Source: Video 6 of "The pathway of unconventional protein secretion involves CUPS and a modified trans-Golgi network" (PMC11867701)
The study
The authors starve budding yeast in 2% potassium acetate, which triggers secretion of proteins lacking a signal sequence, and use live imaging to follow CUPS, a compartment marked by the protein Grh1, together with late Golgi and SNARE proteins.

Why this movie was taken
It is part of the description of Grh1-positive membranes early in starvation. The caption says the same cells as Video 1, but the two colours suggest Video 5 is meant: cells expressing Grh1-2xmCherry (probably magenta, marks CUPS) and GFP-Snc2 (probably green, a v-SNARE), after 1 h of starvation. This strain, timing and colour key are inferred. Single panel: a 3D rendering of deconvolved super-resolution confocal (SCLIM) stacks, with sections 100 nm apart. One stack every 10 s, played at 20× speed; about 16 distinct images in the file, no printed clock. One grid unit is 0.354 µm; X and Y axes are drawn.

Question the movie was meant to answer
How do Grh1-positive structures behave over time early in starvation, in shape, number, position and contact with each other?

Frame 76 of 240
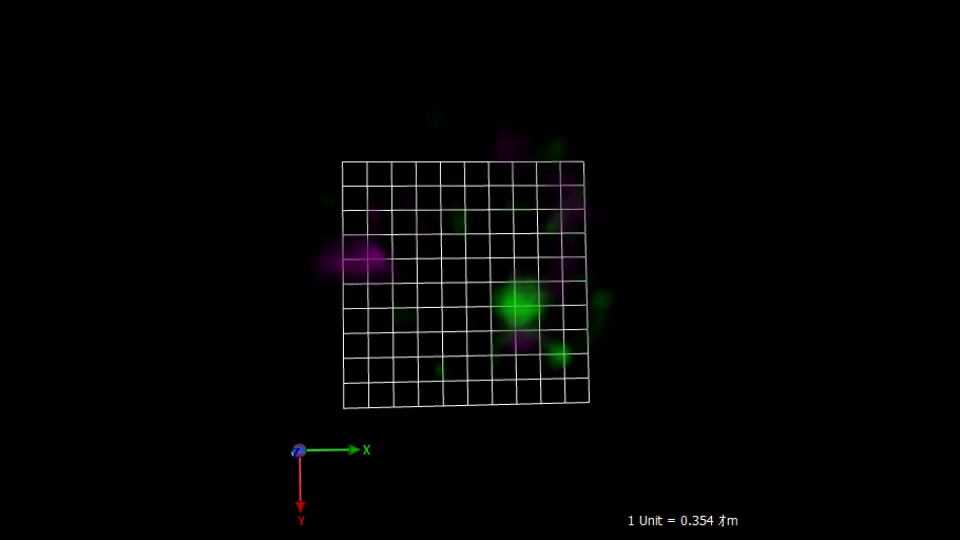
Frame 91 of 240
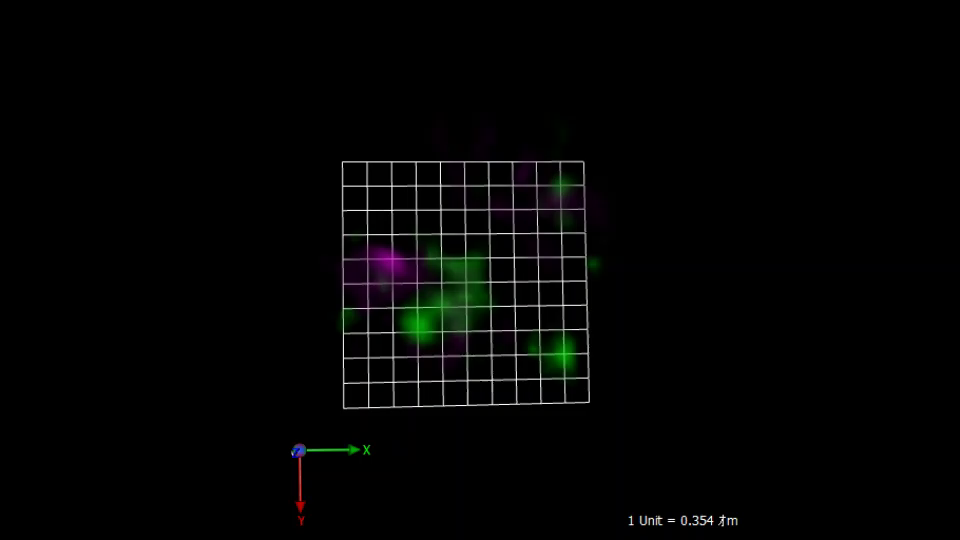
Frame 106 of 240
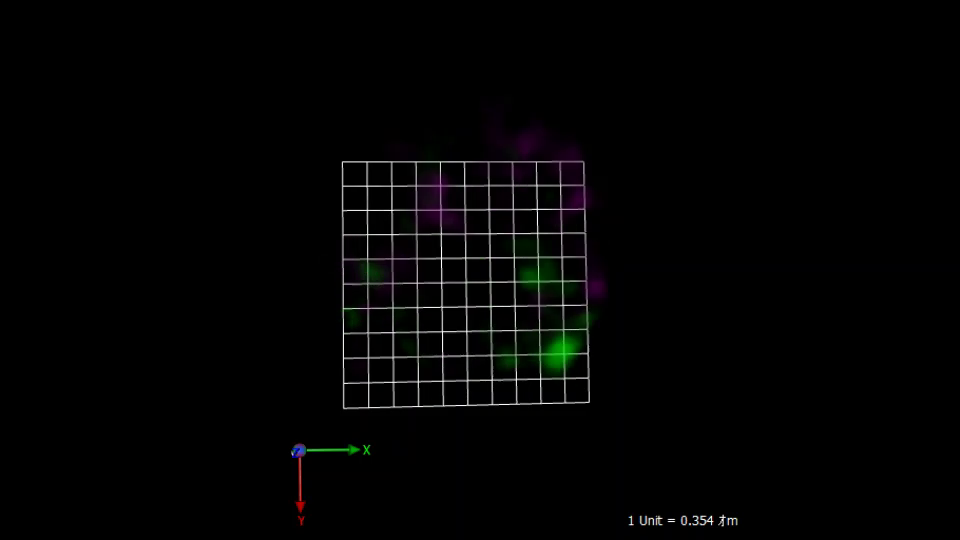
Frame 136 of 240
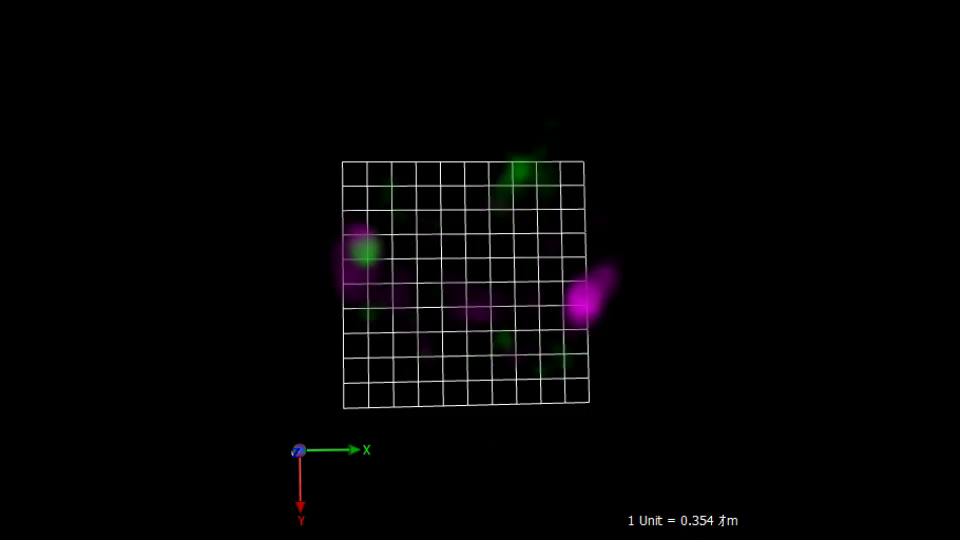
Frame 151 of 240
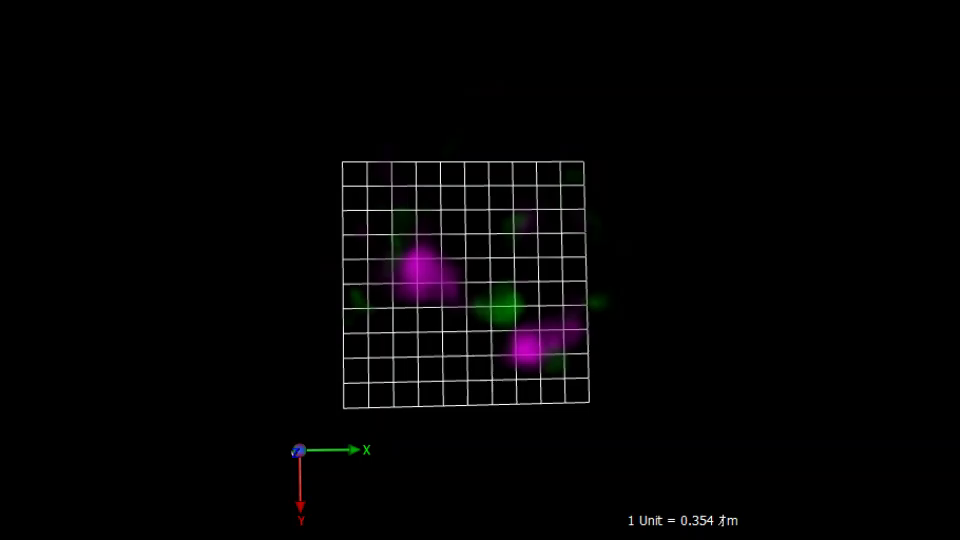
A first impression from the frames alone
Grh1 disperses into dim patches, then bright bodies return within about 30 to 40 s. Seen: Grh1 is a modest patch at 76 to 91 and only dim scattered patches at 106. It then forms two compact spots at 123, a very bright tailed body at 136 and two substantial bodies at 151. Per the notes, total Grh1 fell only about 15% at dispersal but more than doubled on return. Bleaching and new synthesis cannot easily explain such a fast rise. Inference: CUPS precursors early in starvation may be reversible clusters of small Grh1 membranes, or a dim Grh1 pool may be recruited in seconds. Main alternative: bodies leaving and re-entering the imaged depth.

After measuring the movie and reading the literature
Grh1 fades and returns once; cause unknown
In one starved yeast cell the Grh1 signal fades to faint patches and bright bodies reappear within about 30 seconds, but this was seen once, and a 3D rendering cannot tell whether the protein scattered and regathered or simply left and re-entered the imaged depth.

Not tested, and not testable here: whether Grh1 was conserved, whether bodies left the imaged depth, and whether the returning bodies contain the earlier Grh1. These need raw full-depth stacks.

What is seen. Grh1 marks early Golgi membranes that gather into CUPS in starvation. In one cell, 16 stacks 10 s apart, Grh1 is dimmest at frame 106 (maximum 52 of 255), then gives two spots, a bright tailed body and two bodies; the displayed total rises from 829 to 2213 in 30 s. The first reader's description and figures hold, with two corrections: most of the original large body faded in the first 30 s, not at 76-106, and the total halves again just after the return. A quantity that swings both ways like this is not a measure of protein amount.

How often. Two of 16 stacks fall to near-loss, and the second is the last one; so one return is seen. No such stack occurs in 63 from four other early-starvation movies. Video 5 has a comparable rise (x2.58 within three stacks, against x2.80), but never loses its bright bodies; Videos 17, 7 and 16 rise by at most x1.65, x1.43 and x1.34. In the paper's snapshots only 3% of 67 and 7% of 41 wild type cells at 30-45 min had small foci alone, so full dispersal is at most uncommon.

Why. The best guess is mobile clustering and fragmentation exaggerated by a 3D rendering. A constant-protein simulation can reproduce the dimming with one assumed renderer, though not with others. Faint pixels are most abundant in the dimmest stack, but the trend is not significant in this movie and has opposite signs elsewhere. My square-root test is withdrawn, because a square root halves scatter anyway. The rival, a change of sampled depth, is supported by a Snc2 spot that disappears in the two brightest returning stacks and comes back; but that spot fluctuates in other stacks and total Snc2 does not jump. Neither is established, and fast recruitment of a dim pool is not excluded.

Literature. The source reports contact, likely fusion and fission, and offers this movie as potential fission. Curwin 2016 already proposed immature CUPS as collections of vesicles and tubules that form, are consumed and are rapidly dismantled. Only the tens-of-seconds fade and return would be new, and it is one event.

Verdict: a real sequence in the display, of undecided cause and low general interest until summed full-depth stacks are examined.

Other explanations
1. Bodies, or the cell, move relative to the imaged depth (about 35%). For: the Snc2 spot is lost at t9-t10, the bright-Grh1 stacks, and at t15, when total Snc2 also falls from 461 to 83 and Grh1 from 1420 to 935. Against: total Snc2 declines smoothly over t8-t10 (704, 625, 583), and this spot fluctuates anyway (375, 178, 339, 488, 150 over t4-t8), so its loss is suggestive only. No z view or stack limits are available to test this.
2. Recruitment of a dim or cytosolic Grh1 pool in seconds (about 8%). For: fast rise. Against: nothing distinguishes it from clustering; the dim pool is hardly displayed, so untestable here.
3. Smearing of fast bodies during a stack (about 8%). For: elongated dim shapes at t4 and t5. Against: t7 shows separate patches, not one streak.
4. Entry through the side of the crop, gain change, or new synthesis (together about 4%). The t9 profile falls smoothly to zero at the right edge; Grh1 and Snc2 steps are weakly related (r=0.30); synthesis is too slow (established knowledge).

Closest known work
Nearest: PMC4868542 (Curwin 2016; opened at passages). Immature CUPS are Grh1 vesicles and tubules that assemble into foci, are formed and consumed constitutively in growth, are rapidly dismantled if not needed, and break into small clusters without Snf7. Same idea of reversible clusters; what is left as new is only a loss and return within tens of seconds in a starved cell, here once.
PMC11867701 (source; opened): same movie; contact, likely fusion and fission; no near-loss and return.
PMC10950332 (Tojima 2024; opened at passages): SCLIM in growing yeast, early Golgi puncta appear and disappear with lifetimes of a few minutes, Grh1 the earliest marker; growth, not CUPS.
PMC4270098, PMC10112967 (Sec bodies; abstracts only): reversible stress assemblies of ER exit site proteins in fly and mammalian cells. PMC6200761 (abstract only): Grh1 in vitro, not live cells.

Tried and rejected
Square-root display test: looked supportive, but is uninformative, because the square root alone halves the scatter. Faint-pixel test: highest at t7, but no significant trend in this movie and opposite signs in other movies. Snc2 spot as depth marker: weak, since it varies about threefold in other stacks. Spliced or repeated frames: none. Saturation: only t0 has pixels above 220. Bleaching: cannot cause a rise. Side clipping: no sharp edge. Conserved displayed total: rejected. Literature: 8 searches gave no report of the exact event; open papers only, so weak evidence.

